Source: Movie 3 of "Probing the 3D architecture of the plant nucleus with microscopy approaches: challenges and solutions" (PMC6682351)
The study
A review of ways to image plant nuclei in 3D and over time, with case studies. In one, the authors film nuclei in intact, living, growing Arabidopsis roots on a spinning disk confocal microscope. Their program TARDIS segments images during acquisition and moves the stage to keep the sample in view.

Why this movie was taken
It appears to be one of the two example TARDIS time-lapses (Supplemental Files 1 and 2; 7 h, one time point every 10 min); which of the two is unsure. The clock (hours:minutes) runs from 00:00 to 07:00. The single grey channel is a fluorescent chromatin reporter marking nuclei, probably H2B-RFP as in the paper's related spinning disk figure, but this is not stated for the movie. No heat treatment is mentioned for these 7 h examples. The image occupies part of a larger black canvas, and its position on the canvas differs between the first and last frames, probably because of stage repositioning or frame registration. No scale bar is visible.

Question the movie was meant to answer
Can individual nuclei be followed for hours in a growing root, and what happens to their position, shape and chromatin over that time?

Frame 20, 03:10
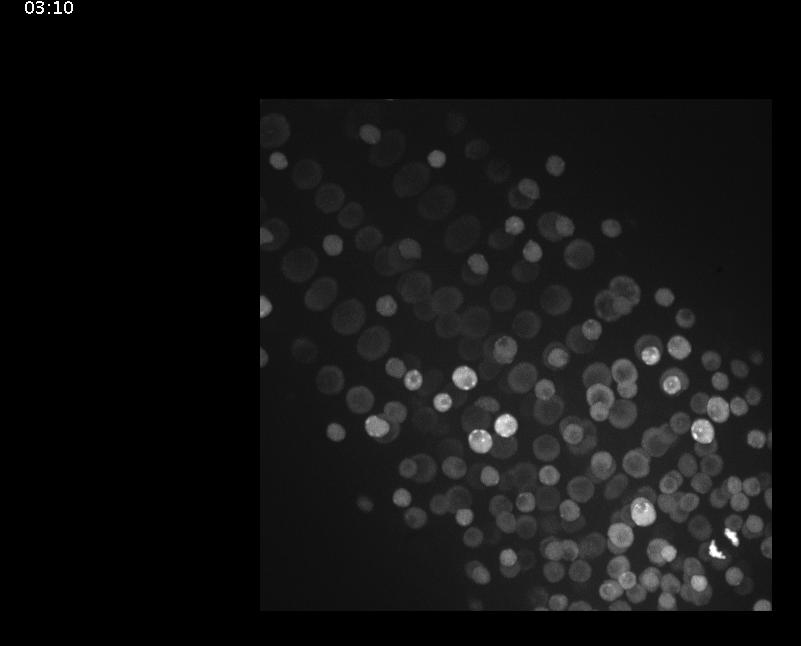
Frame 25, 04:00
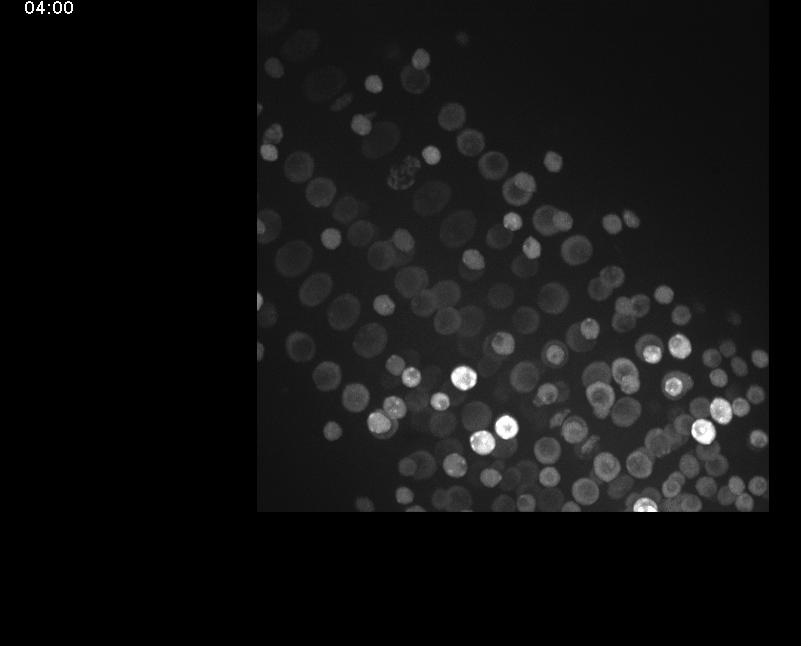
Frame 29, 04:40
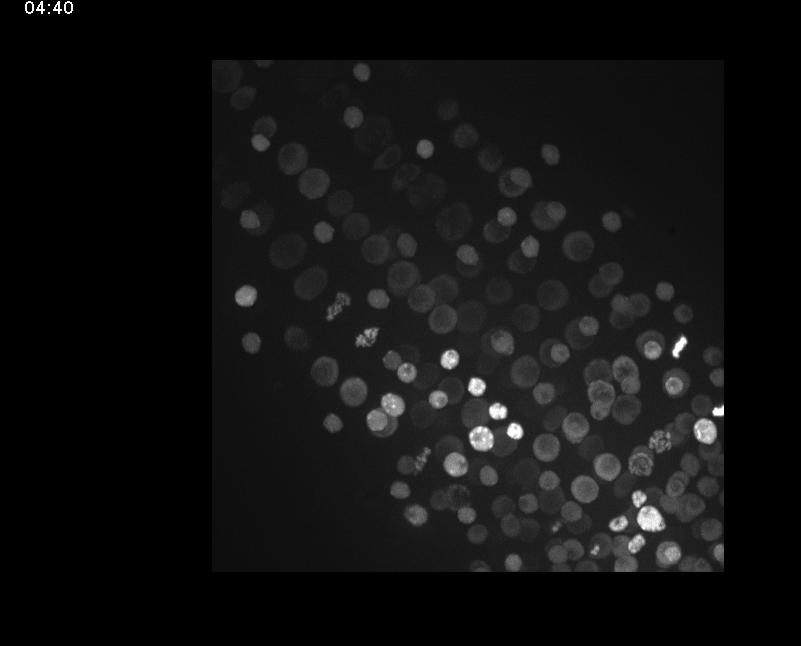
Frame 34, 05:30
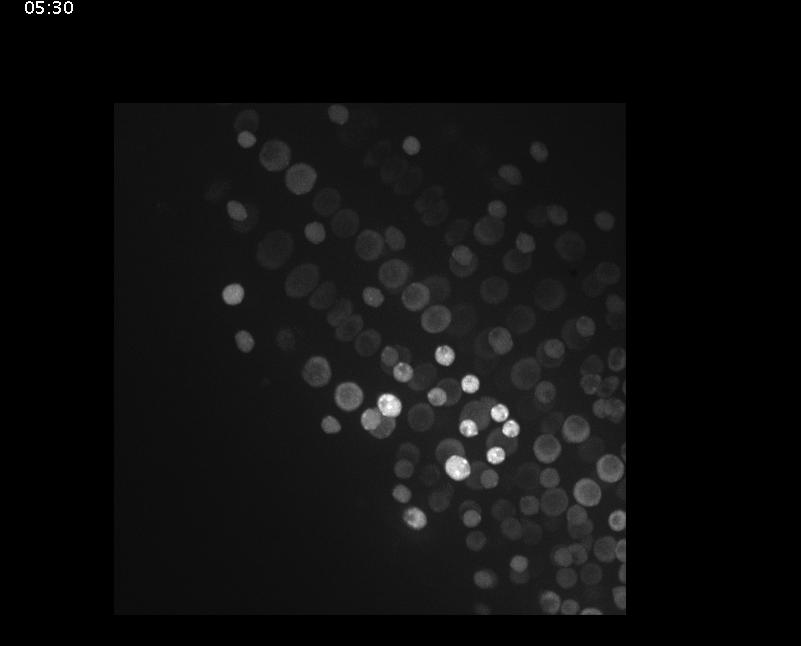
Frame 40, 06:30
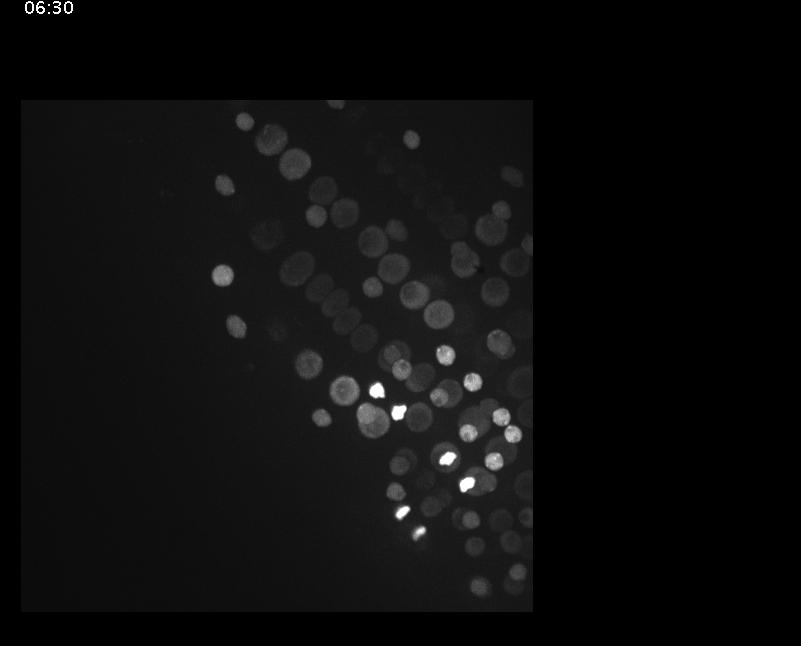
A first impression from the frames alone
A compact block of four neighbouring cells enters and leaves mitosis almost as one unit, with mixed division axes. Seen: all four nuclei are intact at 04:50 and are loose chromosome clusters at 05:00. At 05:10 they range from cluster through plates to parted sets, and daughters fill the group by 05:20. They lie in about a two-by-two arrangement, so the synchrony spans files as well as running along one. One pair parts mainly across the root while others do not, and the nucleus in the middle stays in interphase. Known: root meristem cells generally cycle asynchronously, and clonal relatives can keep similar timing. Inference: a four-cell clone two rounds after a common mother is possible, but the mixed axes and the excluded central cell, which may lie in another layer, leave room for a local cue or cytoplasmic coupling. The block formed next to two dim cells already in mitosis at 04:40, so a short-range spread of mitotic entry is a further possibility.

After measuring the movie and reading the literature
Four neighbouring root cells divide almost together
In one growing Arabidopsis root, four neighbouring nuclei enter mitosis within the same 10 minutes, and 23 of 33 catalogued divisions of this kind of nucleus had a near-simultaneous neighbour; such clustering is already reported in intact roots, and its cause cannot be read from this movie.

What cannot be tested comes first. This is one root, shown as a maximum projection of chromatin alone, for 7 h. Ancestry, contact in depth and signalling between cells cannot be decided, and no other movie contains dividing cells to repeat it.

The block itself is real. Four of four large dim nuclei are intact at 04:50 and condensed at 05:00; by 05:10 one has parted its chromosomes, and by 05:20 daughters fill the space. Drift, saturation and repeated frames do not explain it. The same four nuclei stand together, undivided, back to the first frame.

Two details change. Two small nuclei, not one, overlap the block and stay in interphase, and they slide over it during the 5 h, so they belong to another layer. The mixed axes rest on one cell: three spindles lie 2-16 degrees from the file direction, one 66-67. A crosswise division is not strange in a root (established knowledge).

The block belongs to a pattern. Of 33 catalogued divisions of large dim nuclei, 23 have a partner within 60 pixels and one frame, against 8.3 after shuffling times; without the block it is 19 of 29 against 6.5. The pair count survives removal of any group, missing events and jitter, and shuffled data behave correctly. Against any special status, the largest group (the block plus a pair that leads by one to two frames, six cells) is only borderline in size, p=0.054, or 0.10 under local shuffling. Sixteen divisions of small bright nuclei show no excess.

Kinship is my best guess, about even odds. Five of seven isolated pairs lie along a file, as sisters should. But two members of the block lie side by side across the file, so one four-cell clone would need an unseen crosswise division; two kin pairs that coincide would serve as well. A short-range signal is the main rival. I cannot use unresponsive neighbours strongly against it, because only one within reach is free of overlap, and one leading pair cannot show spread. Shared timing of a layer is also open.

The source paper does not discuss mitotic timing in its text, Figures 1 and 6 or its supplement. PMC11706681 already reports clusters of two to four mitotic events in intact Arabidopsis roots and suggests a local inducing signal. What remains here is chromosome staging at 10 min and division axes for one group: a sound example of a known kind.

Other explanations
1. Short-range signal or coupling between neighbours, about 25%. For: side-by-side partners (A, E, NE/W) are not obvious sisters; pair E leads by one to two frames; PMC11706681 suggests such a signal. Against: five sampled nuclei 30-51 px from a block nucleus show no entry through frame 31, but only (575,428), 44 px away, is free of overlap; two of my three earlier controls were 70-79 px away and do not count as contacts. One leading pair cannot show spread.
2. Shared layer, cell-type or positional timing, about 20%. For: clustering is found among dim nuclei; dim-bright partners are not raised (2 against 1.25, p=0.37), though power is low. Against: dim nuclei in the same area divide at frames 9, 15, 22, 25 and 31-33.
3. Chance, about 5% for the clustering as a whole. For the size of the block alone chance is not excluded (p=0.054 to 0.10): it may be two or three kin pairs that coincide.
4. Projection: contact in 3D is unproven, because the movie is a maximum projection. This cannot create shared timing.
5. Light stress releasing cells together: no support, groups are local and spread over 7 h, but no unlit control exists.

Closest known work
Nearest: PMC11706681 (opened). Light-sheet CYCB1;1-GFP, four intact and four regenerating Arabidopsis roots, every 15 min. Same: mitotic events fall in clusters of 2-4 within about 25 micrometres in intact roots, and a short-range inducing signal is suggested. Different: a cyclin reporter, so no chromosome stages, division axes, named cells or lineage. Left as new here: staging at 10 min and axes for one group, and a time-shuffle test in one root.
PMC3120859 (opened): nuclei every 10 min; division times do not fit a constant-rate Poisson process; orientations mapped. No synchronous neighbour group in the passages read.
PMC5498147 (opened): stem-cell initials divide within a 10 h window in five of six roots, read as synchrony; cites Campilho et al. 2006 (not opened) for modest timing correlation. Looser timing, other cells.
PMC6446972 (opened): week-long lineage tracking of root divisions; no neighbour synchrony in the passages read.
Nothing closer in searches of checks.

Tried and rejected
Block size as special: max group of six gives p=0.054 (0.10 local shuffle), so not claimed. Sharp edge of the group: dropped, only one clean non-dividing neighbour within reach. Bright nuclei: no excess. Spared central cell: rejected, the small nuclei slide over the block. Mother division: none back to frame 1. Tracking through frame 32 failed (0.32), so later stages were read by eye. First plate fit merged bystanders and was redone with masks. The bystander texture rise at frame 31 is put down to overlap with condensed chromosomes; one reading of 0.94 at (675,387), frame 32, lies at the field edge. Ambiguous figures (group I; second spots in K and L) were left out. Root-tip direction, tissue layer and pixel size unknown.

